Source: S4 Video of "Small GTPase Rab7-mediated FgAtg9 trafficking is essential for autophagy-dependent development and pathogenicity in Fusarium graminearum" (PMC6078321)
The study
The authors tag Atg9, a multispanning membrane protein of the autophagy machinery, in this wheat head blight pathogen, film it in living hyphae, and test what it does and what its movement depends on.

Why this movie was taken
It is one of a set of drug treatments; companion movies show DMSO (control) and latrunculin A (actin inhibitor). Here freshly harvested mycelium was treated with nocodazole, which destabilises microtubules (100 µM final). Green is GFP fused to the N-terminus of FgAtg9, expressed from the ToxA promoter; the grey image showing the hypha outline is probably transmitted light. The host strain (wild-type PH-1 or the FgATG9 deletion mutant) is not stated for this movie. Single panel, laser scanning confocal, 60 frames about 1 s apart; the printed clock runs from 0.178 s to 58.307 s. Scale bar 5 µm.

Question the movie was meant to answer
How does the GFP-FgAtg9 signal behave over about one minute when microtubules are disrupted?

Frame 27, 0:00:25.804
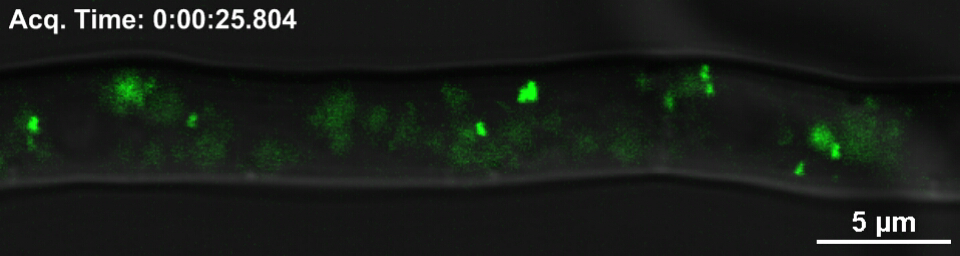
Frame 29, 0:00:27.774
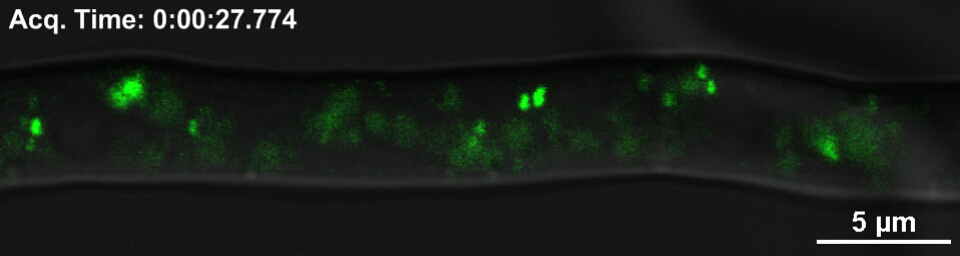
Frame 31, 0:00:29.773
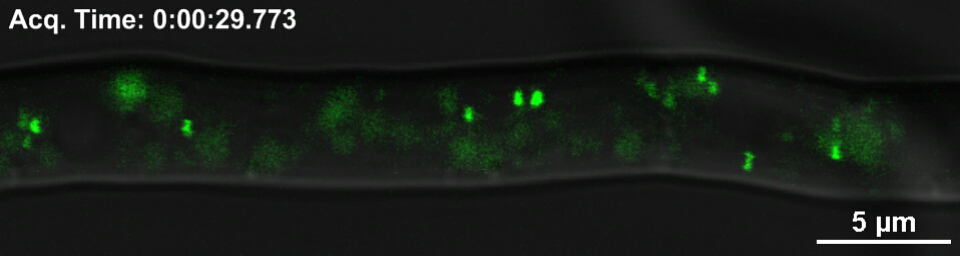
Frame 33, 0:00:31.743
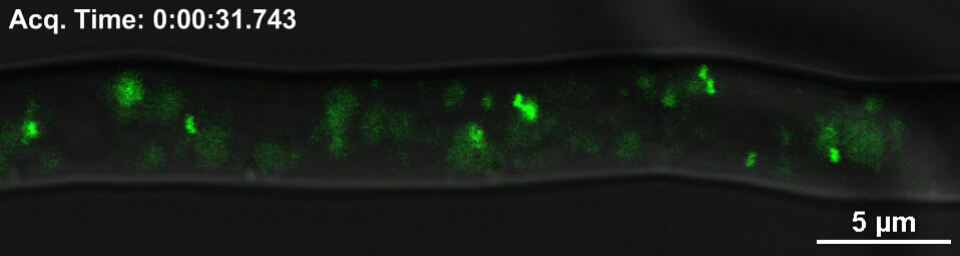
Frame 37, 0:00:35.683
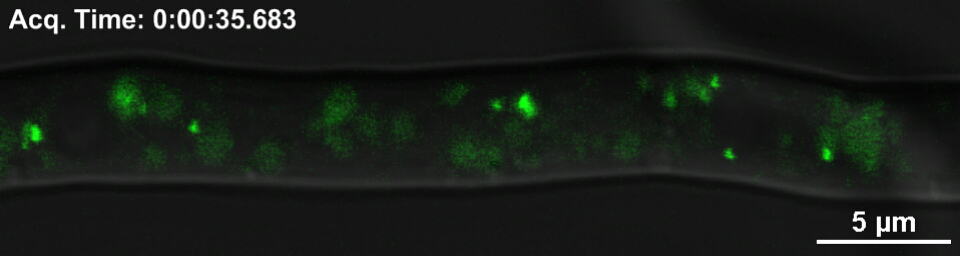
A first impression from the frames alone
Successive carriers go back and forth along one line beside the lower wall. Seen: sharp puncta near the lower cortex at about 26, 30-32, 36-38, 40-43 and 45-54 s all fall in one narrow band running along the wall, over roughly 2.5 µm of hypha. Positions shift left between 26 and 36 s, then back right between 36 and 42 s, with less displacement across the band than along it. The notes treated these as separate ambiguous steps. Inference: pooled, they suggest nearly one-dimensional confinement, as on a cortical actin cable or a surviving microtubule visited in both directions. The space between the wall and neighbouring vacuoles could also channel diffusion. Identity across gaps is not secure.

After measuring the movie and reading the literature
Atg9 spots wander in a narrow wall-side gap
In one fungal thread treated with a microtubule drug, a bright autophagy-protein spot (or a few in turn) moves back and forth in one narrow strip beside the cell wall, in a way that random wandering in a tight gap can reproduce, and similar strips occur in the untreated control.

The cause of this motion cannot be tested in the movie: there is no filament marker, no inert particle in the gap, and only one frame per second. What can be counted is one corridor in one hypha, with 21 positions and 16 single-frame steps.

The observation is real in its main part. From frame 27 bright GFP-FgAtg9 puncta appear in a strip beside the lower wall that was almost empty before. They spread 2.7 µm along the wall and 0.74 µm across it, and steps are 3.3 times longer along than across, still 3.0 without the three largest jumps. The rest of the hypha shows no such elongation (0.8), and randomising step directions rarely gives a window so elongated (1.3%). Drift and scan jitter do not explain it.

Two words go too far. It is not 'one line': depth from the wall changes between early and late puncta, and the largest steps are tilted about 17 degrees from the wall. 'Successive carriers' is unproven: usually one bright spot is present, and frame order is informative only in the early part (P = 0.009, against 0.19 late).

Random wandering in a tight gap is the best account. Displacement along the wall levels off as expected in a box about 2.5 µm long, steps have no persistence, and such reversals are not rare in simulations. A passive slot 0.3 µm wide reproduces both the round small steps and the elongated large ones. A zone above the band stays free of signal throughout, probably an unlabelled organelle. Against this, a slot as wide as the whole band gives far too little elongation, so the gap must be narrower and must shift, which is not seen directly. A moving actin cable stays possible; a surviving microtubule is less likely.

It is not specific to nocodazole. DMSO has an equally elongated patch, and LatA has a weaker, slower one, both beyond chance; the nutrient-rich, starved and rab7 movies do not. Persistence under LatA speaks against actin being necessary, though that movie has little motion.

The paper says only that nocodazole does not significantly affect trafficking; its S3 kymograph contains these spots as an unremarked zigzag, and Figs 1 and 4 do not show the drug. The nearest opened paper reports axis-biased peroxisome walks in Ustilago without microtubules. What is new is only a single local instance for FgAtg9. One side result, one movie each: 21% of steps exceed 0.25 µm under nocodazole, 16% with LatA, 51% with DMSO.

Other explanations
(1) Short runs on an actin cable, about 18%. For: within each epoch positions fit a line to 0.08-0.11 µm and the largest steps share a direction; LatA lowers mobility (16% of steps above 0.25 µm, DMSO 51%); in Ustilago, actin cables are peripheral and myosin-5 moves at 1.29 µm/s, near the largest single step (1.24 µm in 1 s). Against: LatA still has elongated windows beyond chance (3 of 61, P = 0.003), though with low mobility; the small/large step contrast is equally produced by a passive slot; no persistent runs; no actin marker; nocodazole mobility (21%) is close to LatA's. (2) Surviving microtubule, about 10%. For: both directions are used; DMSO has similar patches; depolymerisation is not verified in the movie. Against: 100 µM nocodazole, short reversing moves, elongated windows are not commoner in DMSO (4 of 149 against 7 of 24). (3) Different spots entering focus and wrongly linked, about 7% as the whole account. For: order uninformative in frames 48-56 (P = 0.19), two spots present at 54-56, gaps. Against: order informative in 27-39 (P = 0.009); it would not by itself make a narrow band. (4) Drift or scan jitter: rejected.

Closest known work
Nearest: PMC4895713 (opened), Ustilago maydis: about 95% of peroxisomes and lipid droplets move diffusively; after benomyl, short-range peroxisome walks are significantly longer along the cell axis, linked to actin cables and myosin-5. Same: axis-biased short-range motion in a hypha without microtubules. Differs: other cargo and species, cell-wide and statistically tested, with slow drift to the tip. What is left as new: only that one GFP-FgAtg9 corridor in one F. graminearum hypha shows it, while the rest of that hypha does not. PMC13534743 (opened), budding yeast: Atg9 vesicles diffuse through the cytoplasm. Same protein; no hypha, no corridor. PMC4860496 (opened), Aspergillus nidulans actin cables as presumed myosin V tracks; no Atg9. PMC3237463 and PMC4560779 (abstracts only): myosin-V growth without microtubules; ATG9A trafficking via actin. PMC6078321 (source, opened).

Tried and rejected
Drift, repeated frames; scan jitter. Whole-hypha axial bias under nocodazole: absent, 1.04, against 1.25 in DMSO and 1.29 in rich medium. Passive slot as wide as the pooled band: too isotropic. My earlier argument that isotropic small steps with elongated large ones favour filament runs: withdrawn, a 0.3 µm slot does the same. My earlier statement that LatA has no such patch: withdrawn. The nutrient-rich patch: within chance (P = 0.09). Hole-edge test: uninformative; the finder missed the empty zone here and gave LatA 1.38 (n = 25), rich 0.87 (7), rab7 1.17 (7). The tracker drops steps above 1 µm and needs isolated spots; the randomised null treats steps as independent.

